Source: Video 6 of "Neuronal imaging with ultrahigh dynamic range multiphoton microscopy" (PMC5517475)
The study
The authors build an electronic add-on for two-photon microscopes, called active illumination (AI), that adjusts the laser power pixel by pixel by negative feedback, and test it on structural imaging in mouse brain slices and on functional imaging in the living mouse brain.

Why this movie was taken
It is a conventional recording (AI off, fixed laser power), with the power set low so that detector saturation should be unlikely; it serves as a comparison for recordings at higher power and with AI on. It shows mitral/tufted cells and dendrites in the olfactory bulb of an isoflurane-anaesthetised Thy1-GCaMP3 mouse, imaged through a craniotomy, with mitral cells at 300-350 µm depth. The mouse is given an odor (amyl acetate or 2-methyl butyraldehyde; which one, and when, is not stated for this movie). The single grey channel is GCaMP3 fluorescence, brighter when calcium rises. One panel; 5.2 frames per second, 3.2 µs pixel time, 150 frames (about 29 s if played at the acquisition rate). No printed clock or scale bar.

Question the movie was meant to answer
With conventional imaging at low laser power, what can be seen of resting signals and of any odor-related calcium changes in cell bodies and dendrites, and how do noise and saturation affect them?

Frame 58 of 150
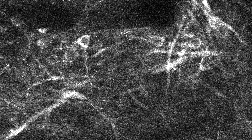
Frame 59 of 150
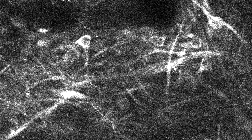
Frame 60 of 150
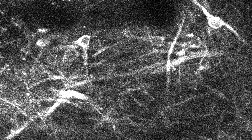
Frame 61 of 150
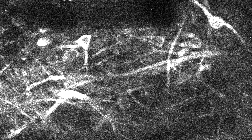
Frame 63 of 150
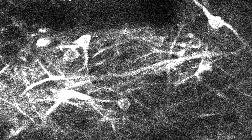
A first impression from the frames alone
Spontaneously pulsing cell goes dark through the population response and returns brighter than before. Seen: soma and dendrite pulse early, are still visible in frame 47, stay faint from about 52 to 98, and reappear from 101, with a very clear soma and dendrite in 107-116. Established: odor can suppress mitral cells under anaesthesia, and GCaMP3 shows suppression poorly unless resting activity is high. Inference: inhibition followed by release or rebound. The dimming starts slightly before neighbours visibly rise, so inhibition from these imaged neighbours is not a sufficient explanation; unseen cells, the glomerular layer, a lull or depth change remain possible.

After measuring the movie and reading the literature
One pulsing olfactory neuron pauses during odor response
In three of three recordings of the same patch of mouse olfactory bulb, one cell that glows in slow pulses at rest stays dim while its neighbours respond strongly, presumably to the odor, and later pulses again, but the brighter-than-before return happened in only one of the three.

The test that would settle the cause, a recording without odor, is not among the movies. In two of the three recordings the cell's pulses were already weakening 16-20 frames before the response. What follows is one cell in three movies.

A cell at the upper left, with a thin dendrite running down from it, brightens and dims every two to three seconds at rest. Its soma peaks at frames 10, 21, 37 and 47, and the dendrite follows. From frame 53 to 95 the soma lies at a flat floor, 35% below its resting mean and below its resting troughs, while almost everything around it brightens. It resumes at frame 97 and peaks above any earlier pulse, 121 against 77. The first reader saw correctly.

Artefact is unlikely. Drift correction leaves the pause unchanged, and static puncta beside the cell do not follow it over the record. They do dip about 4% at frames 53-56, and in Video 8 they covary with the soma before the response (r 0.49), but the cell's fall is ten times larger.

Videos 7 and 8 show the same field, and the cell is silent through the response and pulses again in both: three of three. Video 8 used active illumination, so the conventional detector is not the cause. The extra-bright return is absent in both, so it is one of three, and I do not call it rebound.

How surprising is the alignment? Placing each silence at random gives a joint chance of 0.007, but 0.09 for the two repeat movies alone. With the waning beforehand, I put odor-linked suppression at about 65% and a spontaneous lull at about 30%. The claim that dimming precedes the neighbours is weak: it is the last pulse decaying and the next one missing. Resumption came with the neuropil at 57%, 21% and 20% of peak, so no simple release level appears.

The mechanism is untested. Lateral inhibition and loss of excitatory drive remain open; published glutamate imaging favours the latter for many suppressed cells.

The source paper reports increases and decreases and plots decreases in another field. This cell is visible in Fig. 5D-E but unmarked and not plotted, and the supplement does not mention it. The nearest paper I opened, PMC10157098, finds suppressed mitral responses abundant with GCaMP6 and says GCaMP3 shows them poorly. What remains new is small: one GCaMP3 cell whose resting pulses make a repeated pause visible.

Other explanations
1. Spontaneous lull or slow activity cycle that spans the response, about 30%. For: waning before onset in Videos 7 and 8; strong early pulses weakening in both; chance coverage 0.09 for the two repeats; rat mitral cells have spontaneous silences averaging about 129 s (PMC4254087). Against: 3 of 3 pauses cover the response, no comparable silence elsewhere in the records, all three resume.
2. Focus shift or movement, about 3%. For: no structural label; 4% dip of static puncta in main frames 53-56; puncta-soma r 0.49 before the response in Video 8; slow sideways drift of 0.9 px in Video 8. Against: drift correction leaves the pauses unchanged; whole-record puncta correlations -0.12, -0.10, -0.09; a drop of 35-52% is much larger.
3. Display scaling, clipping or background, about 1%. Against: neighbours brighten while the cell dims; almost no soma clipping in the pause; ring background near zero; Video 8 agrees.
4. Bleaching or damage, under 1%. Against: pulses return in all three.
Sub-questions within the best explanation: inhibition by the imaged neighbours cannot be told from unseen sources, and the apparent early dimming excludes neither. Reduced excitatory input is equally open (PMC8059884). True rebound as a property of this cell: about 15%, seen in 1 of 3.

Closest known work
Nearest: PMC10157098 (opened by passages). Suppressed odor responses abundant in mitral cells, anaesthetised and awake, with GCaMP6f; says suppression is readily measured with GCaMP6 but not GCaMP3. Left as new: one pulsing cell in which GCaMP3 does show it, with repeated pause and resumption.
PMC5517475 (source, opened): same preparation, decreases in another field; this cell not plotted.
PMC8059884 (opened by passages): suppressive mitral/tufted calcium responses nearly always accompany reduced glutamate input; an alternative mechanism.
PMC6662826 (opened by passages): excited and suppressed responses sorted into early, late and off periods; off-excitation occurs. No paired pause and overshoot in one pulsing cell in the passages read.
PMC4254087 (opened by passages): rat mitral cells have long spontaneous silences; odor inhibition is visible only when cells are active. Same logic, and the basis of the lull rival; spikes, urethane, much longer cycles.
PMC4219419, PMC5719977, PMC3610170 (opened by passages): mitral/tufted odor imaging, the first two including Thy1-GCaMP3 mice; nothing nearer in those passages.

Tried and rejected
Drift: per-frame correction leaves all three pauses. Focus by static puncta: no matching dimming over the record, with the Video 8 pre-response correlation of 0.49 noted as a caution. Neuropil bleed-through: pause trace correlation -0.17, 0.18, -0.06. Saturation: essentially only the return phase of the main movie clips. Shared pulse drive with a second cell near x 155, y 41: correlated near lag 0-1 in Videos 7 and 8 (0.55, 0.71) but not in the main movie (lag 0 negative), so not claimed. General rebound: 1 of 3, rejected. Dimming leading the neighbours: weakened, since it is decay of the last pulse plus a missed pulse. Random placement of the pause: joint 0.007, repeats alone 0.09, so chance is not rejected by the repeats alone.

